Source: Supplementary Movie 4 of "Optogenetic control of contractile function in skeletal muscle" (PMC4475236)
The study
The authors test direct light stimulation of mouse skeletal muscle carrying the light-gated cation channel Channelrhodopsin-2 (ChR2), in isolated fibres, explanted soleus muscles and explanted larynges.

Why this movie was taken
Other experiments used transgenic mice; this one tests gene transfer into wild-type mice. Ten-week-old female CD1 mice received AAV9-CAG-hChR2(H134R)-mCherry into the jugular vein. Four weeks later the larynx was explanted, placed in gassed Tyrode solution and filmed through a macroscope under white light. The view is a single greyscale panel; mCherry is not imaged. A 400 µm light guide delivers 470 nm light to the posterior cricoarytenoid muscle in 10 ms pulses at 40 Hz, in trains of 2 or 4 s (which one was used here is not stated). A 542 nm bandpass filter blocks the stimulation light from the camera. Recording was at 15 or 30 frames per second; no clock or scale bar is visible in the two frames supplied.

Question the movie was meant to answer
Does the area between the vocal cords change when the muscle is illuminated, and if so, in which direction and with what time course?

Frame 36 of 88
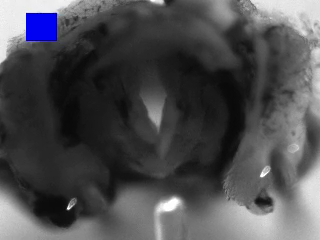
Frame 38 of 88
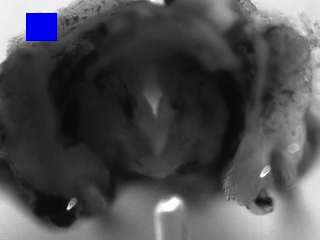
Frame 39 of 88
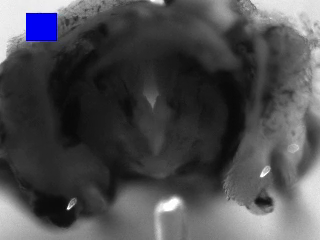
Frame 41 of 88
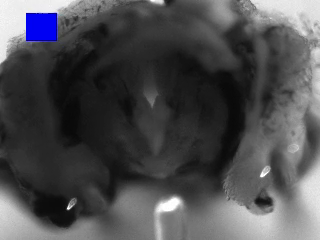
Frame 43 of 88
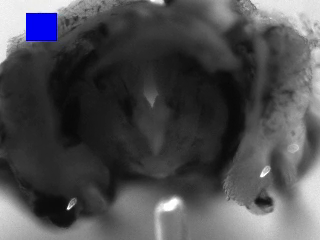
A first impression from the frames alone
Light opens the glottis only briefly: the opening collapses while the light stays on and never returns during the train. Seen: the glottal wedge more than doubles in width at frame 36, has lost most of the gain by frame 38 and is at about its resting outline by frames 40-41. The guide tip and stimulus marker stay on through frame 64. Known: direct activation at 40 Hz would be expected to give a summed, held contraction, and the notes describe a held opening in the study's transgenic larynx. Inference: excitation probably fails after the first few pulses. A desensitising ChR2 current may fall below threshold in sparsely expressing fibres, sodium channels may inactivate under slow-closing ChR2(H134R), or a transduced nerve ending may fail to keep driving the muscle. These make different predictions for brighter light. This matters for any pacing therapy, where inspiration needs sustained opening.

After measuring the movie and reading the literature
Light opens the mouse larynx only briefly
In one filmed mouse larynx given a light-gated channel by virus, flickering blue light pulls the vocal cords apart for about a fifth of a second, then they close again although the light keeps flickering undimmed; the authors already report and plot this for four larynges.

The cause of this brief opening is untested: nobody recorded voltage from AAV fibres, blocked the nerve or varied the light in these larynges, and the movies cannot substitute. What can be settled is the movement, in 1 of 1 train of the one AAV larynx filmed.

The first reader saw correctly. The glottal wedge is 121 px at rest, 585 and 565 px in frames 36-37, 235 in frame 38, 131 in frame 39 and 120 ± 2 late in the train. Its edges return to rest, and a shape measure falls from 1.0 to 0.02. If filmed at 15 frames per second, the opening lasts about 0.2 s of 2 s. Other thresholds give a slight excess or deficit during light; both appear in frame 35 before anything moves, so I take them as scattered stimulus light.

One refuting condition could be checked. Tip halo and tissue glow stay constant to the end, with the beat expected of pulsed light. The light did not fade, though power within the muscle is unknown.

The comparison is mixed. A transgenic larynx holds its opening at 0.96-1.02 in 1 of 1 train. Another, with a different muscle lit, loses about half its closure within some 6 frames and then holds. So a partial sag occurs with strong expression too, and the AAV larynx is the extreme case.

Why it collapses is inference. I favour failing excitation, about 60%, split evenly between depolarised fibres that cannot refire and weak current that falls below threshold. Transgenic soleus at 50 Hz fires once, then sits on a plateau, and continuous light gives transient force and opening. But soleus still makes about 80% force at 5 ms, 50 Hz and holds at 10 ms, 40 Hz, and another laboratory saw sustained contraction under long light, so depolarisation alone is not enough. Few positive fibres, 10%, explains weakness and perhaps, with a normal sag, the collapse (about 20%). Nerve endings and antagonist muscles remain possible but less likely.

The finding is not new. The authors state for n=4 that the opening "was only transient and declined nearly to baseline during stimulation", plot it in Fig. 7b and call for better expression. The nearest other paper reports light-driven whisker movements that adapt during prolonged light in transgenic mice. What remains is whether more expression or a faster opsin would cure it, which this movie cannot answer.

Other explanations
1. Too little total force, about 20%. For: only 10.2 ± 3.6% of fibres express (n=3); a partial sag exists in transgenic larynx (Fig. 6c) and a loss of about half in movie 3, so a weak muscle sagging below the load could drop to rest. Against: no measurable residual here. Untested: force.
2. Transduced nerve endings firing only at onset, about 8%. For: CAG is not muscle-specific (established knowledge). Against: Fig. 7a shows mCherry in muscle fibres. Untested: no block.
3. Late co-activation of closing muscles by scattered light, about 7%. For: light on another laryngeal muscle closes the glottis in movie 3; the +40/+50 thresholds read slightly below rest. Against: that dip precedes the opening (frame 35), edges are at rest.
4. Light fell or guide moved, about 2%. Against: halo, tissue glow and beat constant. Power inside the muscle is not measured.
5. Metabolic fatigue, about 2%. Against: takes minutes in soleus (Fig. 4).
6. Focus, editing or threshold artefact, under 1%. Against: fixed landmarks, edges, projection.

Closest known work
PMC4475236 (source, opened): the same result, n=4, plotted. Left as new: only the frame-level check that the light stayed constant and that movie 3 also sags by about half.
PMC6485730 (passages opened): nearest other paper. Light on transgenic whisker-pad muscle gives protractions that adapt during prolonged illumination, persistence index (final/peak) 0.30. Same: light-driven movement fades while light stays on. Differs: 1 s step light, transgenic, incomplete fading, no AAV, no larynx.
PMC4633712 (passages opened): transgenic ChR2(H134R) muscle; long light gave sustained contraction with persistent depolarisation. Differs in outcome, no AAV; it speaks against depolarisation alone always ending contraction.
PMC12409377 (passages opened): AAV9/AAVMYO opsin in rat tongue, airway dilation; the decline in the passages read is over weeks, not within a train.

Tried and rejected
Fixed-threshold "residual opening" and higher-threshold "residual narrowing": both begin in frame 35 before movement; taken as light veil. Phase correlation of the folds jumped inconsistently in frames 36-38; replaced by edges. The whole-image difference used first for movie 2 is not an opening measure and showed changes before the marker; the projection shows no movement then. Left-right asymmetry (right edge moves about 10 px, left about 5, right returns later): one larynx, not pursued. Five searches found no second report of within-train collapse in AAV muscle; open-access search only.

